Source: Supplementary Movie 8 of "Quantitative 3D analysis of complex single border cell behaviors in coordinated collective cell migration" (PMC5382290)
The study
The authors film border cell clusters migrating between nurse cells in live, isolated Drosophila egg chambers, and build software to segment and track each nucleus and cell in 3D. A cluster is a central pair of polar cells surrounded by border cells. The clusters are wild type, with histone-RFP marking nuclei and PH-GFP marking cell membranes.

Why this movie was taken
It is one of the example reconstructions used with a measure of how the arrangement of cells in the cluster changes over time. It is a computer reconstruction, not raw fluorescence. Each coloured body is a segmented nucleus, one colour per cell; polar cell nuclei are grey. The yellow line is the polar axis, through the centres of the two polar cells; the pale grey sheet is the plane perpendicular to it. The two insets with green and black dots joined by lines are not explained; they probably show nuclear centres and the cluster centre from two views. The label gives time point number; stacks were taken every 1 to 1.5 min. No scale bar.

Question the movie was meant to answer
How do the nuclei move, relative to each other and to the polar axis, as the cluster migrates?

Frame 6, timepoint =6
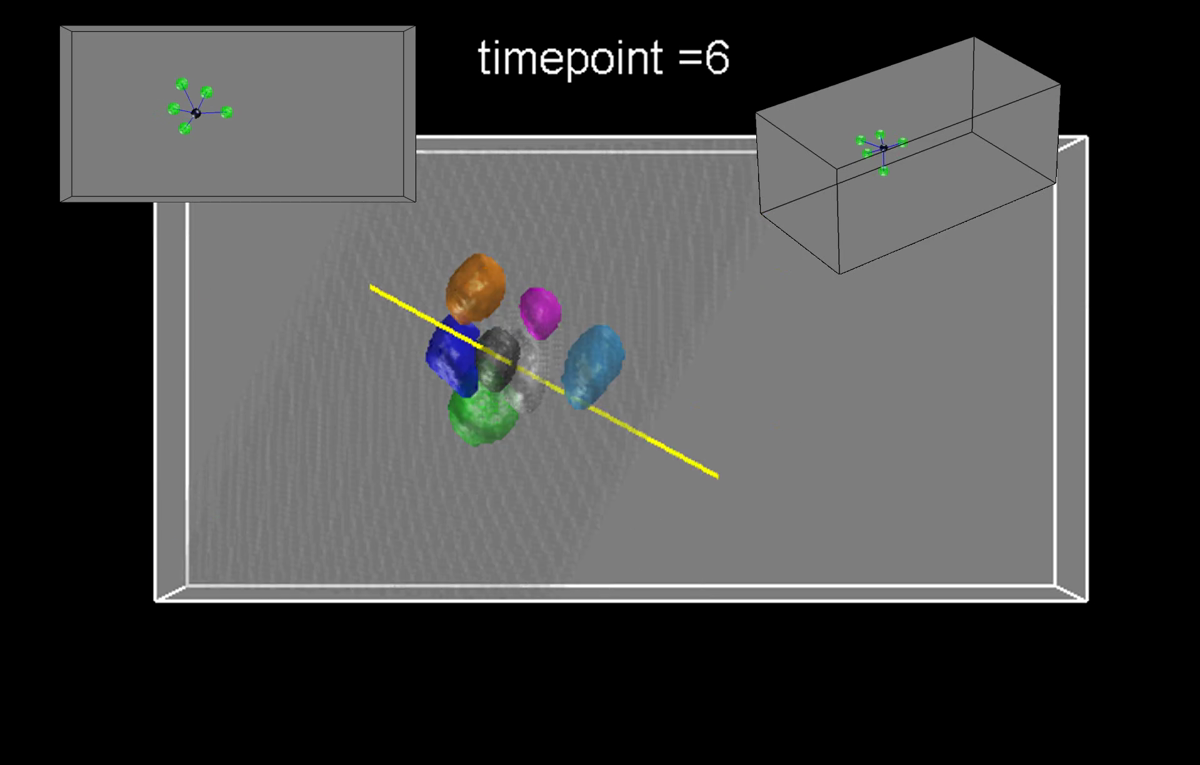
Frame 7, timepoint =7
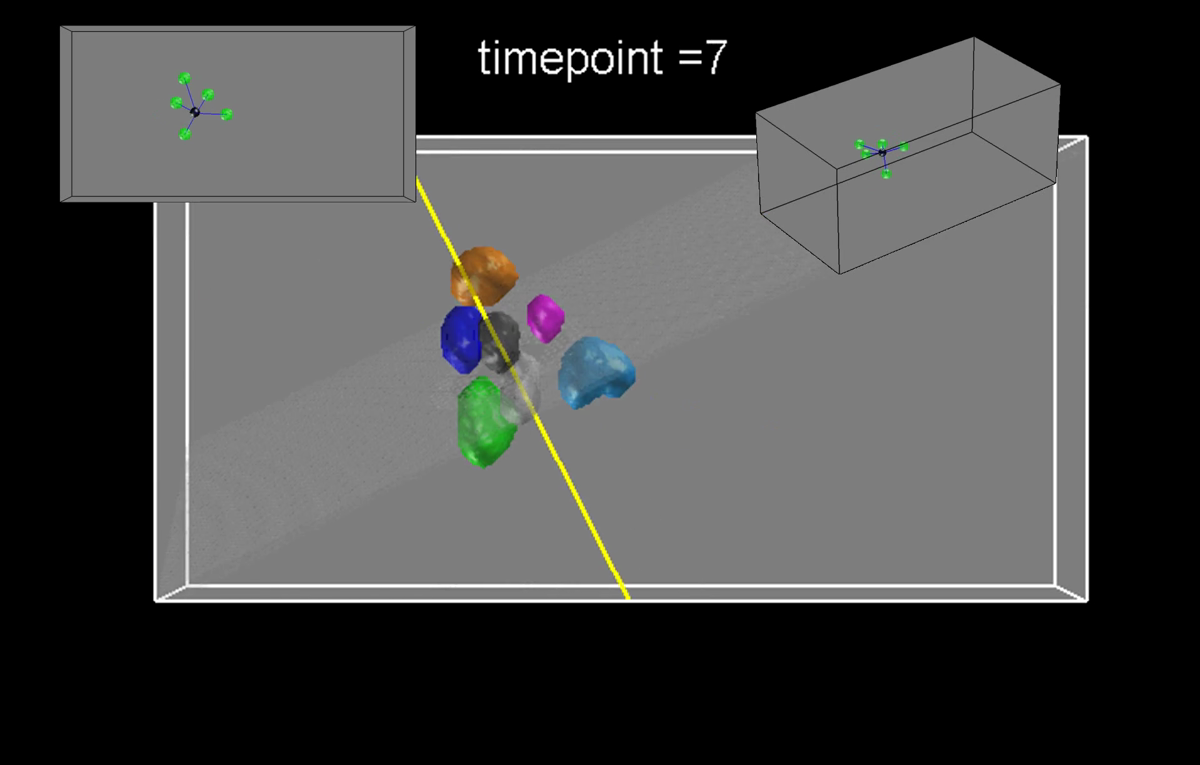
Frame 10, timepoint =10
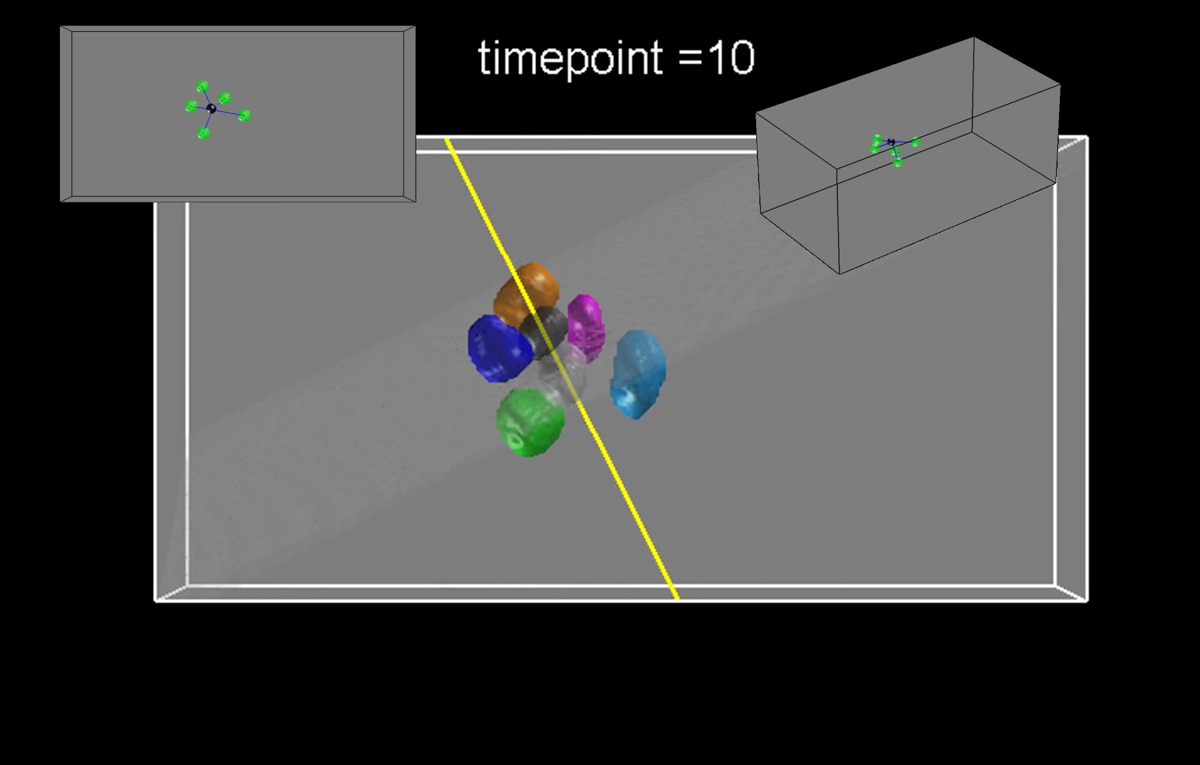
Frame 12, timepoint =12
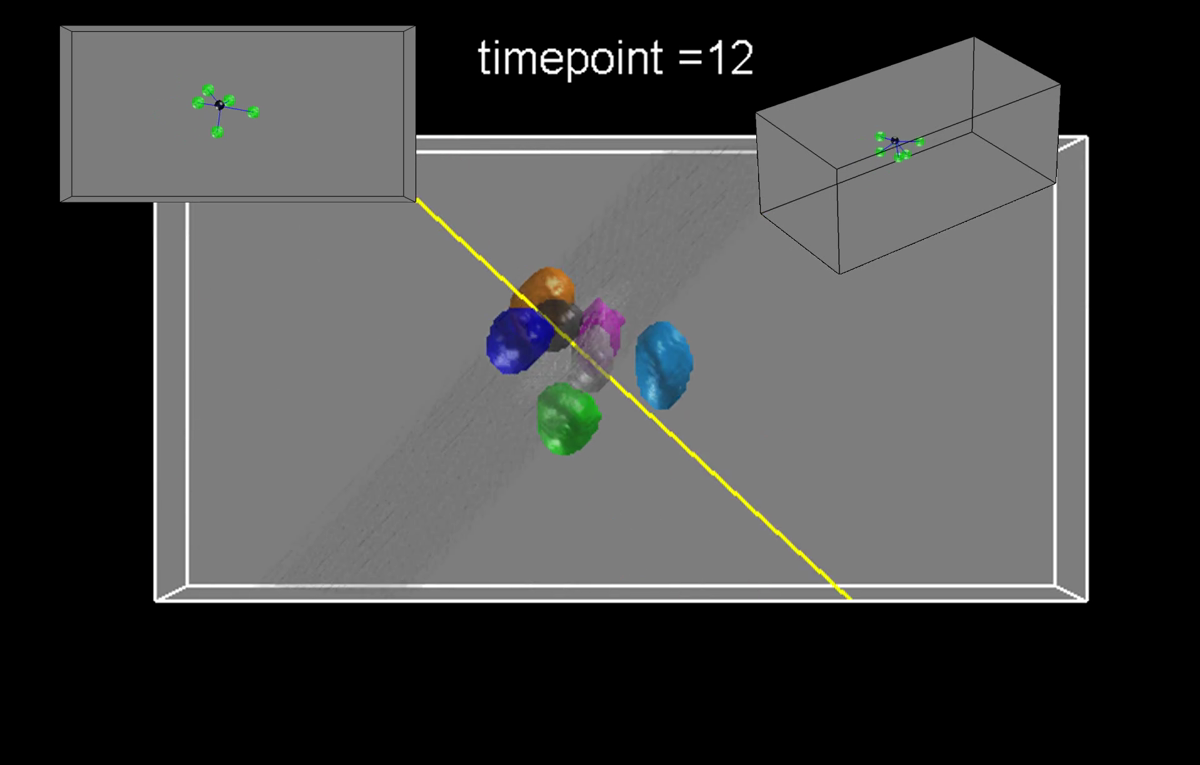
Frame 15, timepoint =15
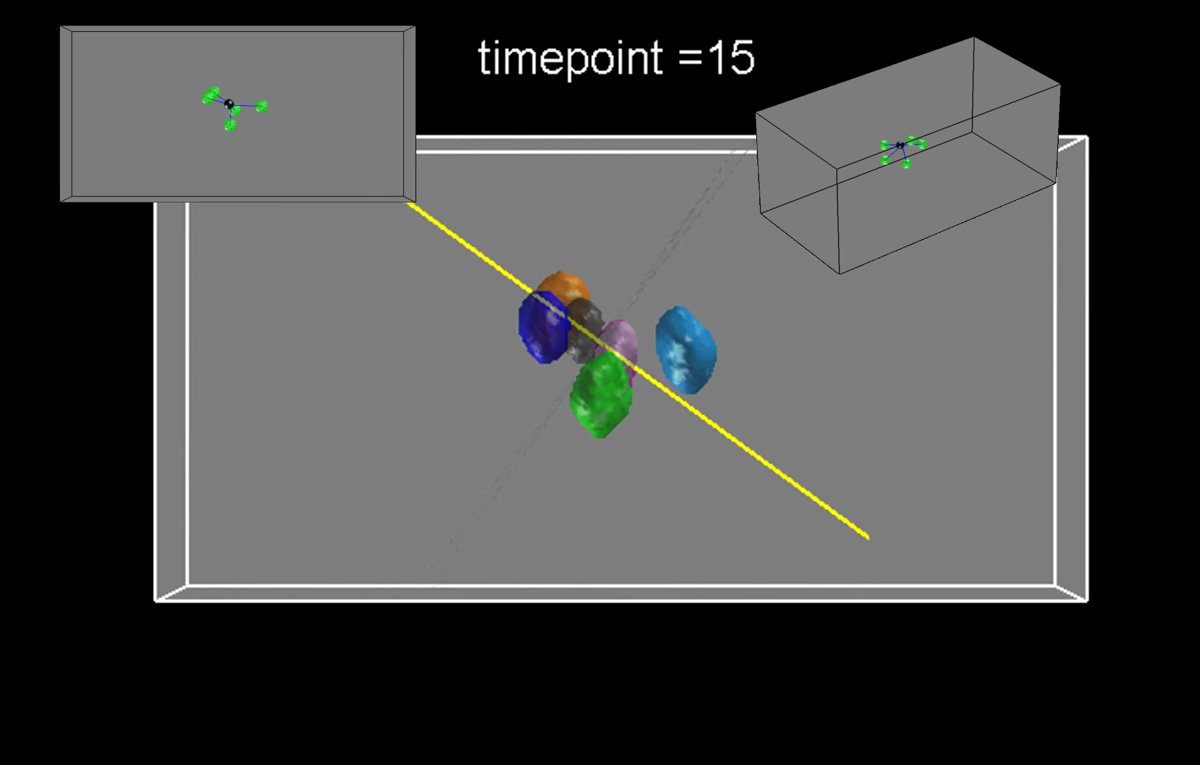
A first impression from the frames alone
The leader's nucleus may advance in repeated stretch-and-catch-up cycles, not just once at timepoint 17. Seen: the lone nucleus alternates between broad along the travel direction (timepoints 7, 13-14, 17) and narrow along it (10-12, 15, 18). At 6-7 its front edge moves forward while its rear edge stays or slips back, and the rear catches up over 7-10. At 12-13 the front advances while the rear holds, and the rear gains more at 14-15. The episode at 16-18 repeats this most strongly. The notes treated the shapes at 7 and 17 as isolated. Front-first order recurring three times is less easily blamed on one faulty outline. Inference: the leader's nucleus may act as a wedge or piston, deformed each time its cell enters a gap between nurse cells and released when the rear is pulled or pushed through. Known from other work: nuclei can limit passage through tight spaces. The events are few and each broad phase lasts only one to three time points, so chance alternation is possible.

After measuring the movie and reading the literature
Leader nucleus lurches once; no repeated cycle shown
In one reconstructed fly cell cluster, the front cell's nucleus is drawn bent and stretched just before one large forward step, but the claimed repeated stretch-and-catch-up rhythm is not distinguishable from fluctuation of the outline.

Border cells travel as a small cluster squeezed between nurse cells, led by one front cell. The first reader proposed that the leader's nucleus advances in repeated strokes, front edge first and rear catching up, perhaps as a wedge in narrow gaps.

The tests the claim needs came out against it or cannot be run. Three width peaks in 14 time points are what shuffled widths give (P=0.82). Front steps predict next rear steps only if the final episode is included, and even then not significantly more than the reverse (p=0.17). Width does predict the next forward step over time points 6-18 (r=0.59, p=0.026), which favours the claim, but removing the single last step reduces this to 0.20. A regular cycle of the seen size would have been detected in 90-100% of simulations; a weak or irregular one might be missed. Raw fluorescence, depth, membranes and myosin are absent here, so the wedge or piston role is untested.

What is seen is narrower. The nucleus, normally a flattened body across the direction of travel, broadens at 7, 13-14 and 16-17 and is narrower at 10-12, 15 and 18. It is bent only at 7 and 17. Both bent outlines are followed by a gain of the rear edge, 18 and 48 pixels. The middle episode is only two to three voxels.

The strong event, at 16-18, is one event in one nucleus. Its outline covers the previous position at the rear and the next at the front. A true stretch would do this, and so would movement during the scan, since stacks come every 1-1.5 minutes and nuclei are cut from a smoothed mask by a Gaussian mixture. Other time points also overlap their neighbours this way. Turning of the flattened nucleus could explain the milder broadening at 12-16.

In Movie 7, the only other leader that could be measured, there is no bent outline and no front-first order. Movie 1a suggests one elongation and rounding by eye.

The paper plots nuclear volume and speed and cell surface deformation, not nuclear shape. It mentions a 3-4 minute periodicity of the cell surface, called inconclusive, and says nuclei generally stay round. Deformation followed by a burst of speed is established in tumour cells in pores (PMC6627020).

Conclusion: the shape changes are in the rendering; a repeated cycle is not shown; one lurch remains, real or a scanning effect.

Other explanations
1. Motion during the stack plus segmentation. For: stacks every 1-1.5 min, interpolation, smoothing, one mask conserving total nuclear mass, split by Gaussian mixture; area up then down at t16-18; faulty outlines elsewhere (magenta t12-14; green at t45 of Movie 7). Against: blue is not bent at t17; raw images cannot be checked. 0.45 for t17.
2. Turning of a flattened nucleus (about 90 x 54 px) broadens its projection without stretch. For: t12-16 height stays 81-90 px while width goes 60-74. Against: does not give bent outlines. 0.5 for t12-16; untestable without depth.
3. Cyclic wedge or piston. For: two bent outlines then rear gain; tumour-cell analogy. Against: tests above. 0.07.
4. Common cluster advance: followers also move forward in most steps, so part of each rear gain is shared; does not explain 37 px for the leader against 5-13 px in blue, green and orange at t17-18 (green's t17 outline is contaminated).

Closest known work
Nearest opened: PMC6627020 (passages), HT1080 tumour cells in collagen and pores. Same: nuclear deformation, then rounding with a burst of speed, repeated and stronger with confinement. Differs: cultured single cells, measured and perturbed; it leaves open whether this occurs in development. Left as new here: at most one or two unverified events in one border cell nucleus.
PMC5382290 (source, opened): possible periodicity of the cell surface, not of the nucleus.
PMC11338266 (not opened; abstract opening): forces on nuclei in hydrogel channels; different system.
From memory, not found by checks and not opened: a 2023 Penfield and Montell study on nuclear lamin and leader-nucleus deformation in border cells. If as recalled, it covers the wedge idea in this cell type; a lead only.

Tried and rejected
Frame 19 duplicates t18 (difference 0.09); excluded. The first mask was split by the yellow line; repaired by closing. Followers: front-first asymmetry is not significant in blue, green or orange (p 0.16, 0.14, 0.75) but, as in the leader (0.18), blue and green lean the same way; blue's width variation (CV 0.15) equals the leader's (0.14), partly through occlusion. Green at t17 is contaminated and not used for shape. Outlines in Movies 1a and 3 unreliable, not used as numbers. My earlier statement that the test has low power was wrong for a regular cycle of the claimed size. Could not be run: raw fluorescence, 3D aspect ratio, finer time steps, relation to protrusion or myosin.

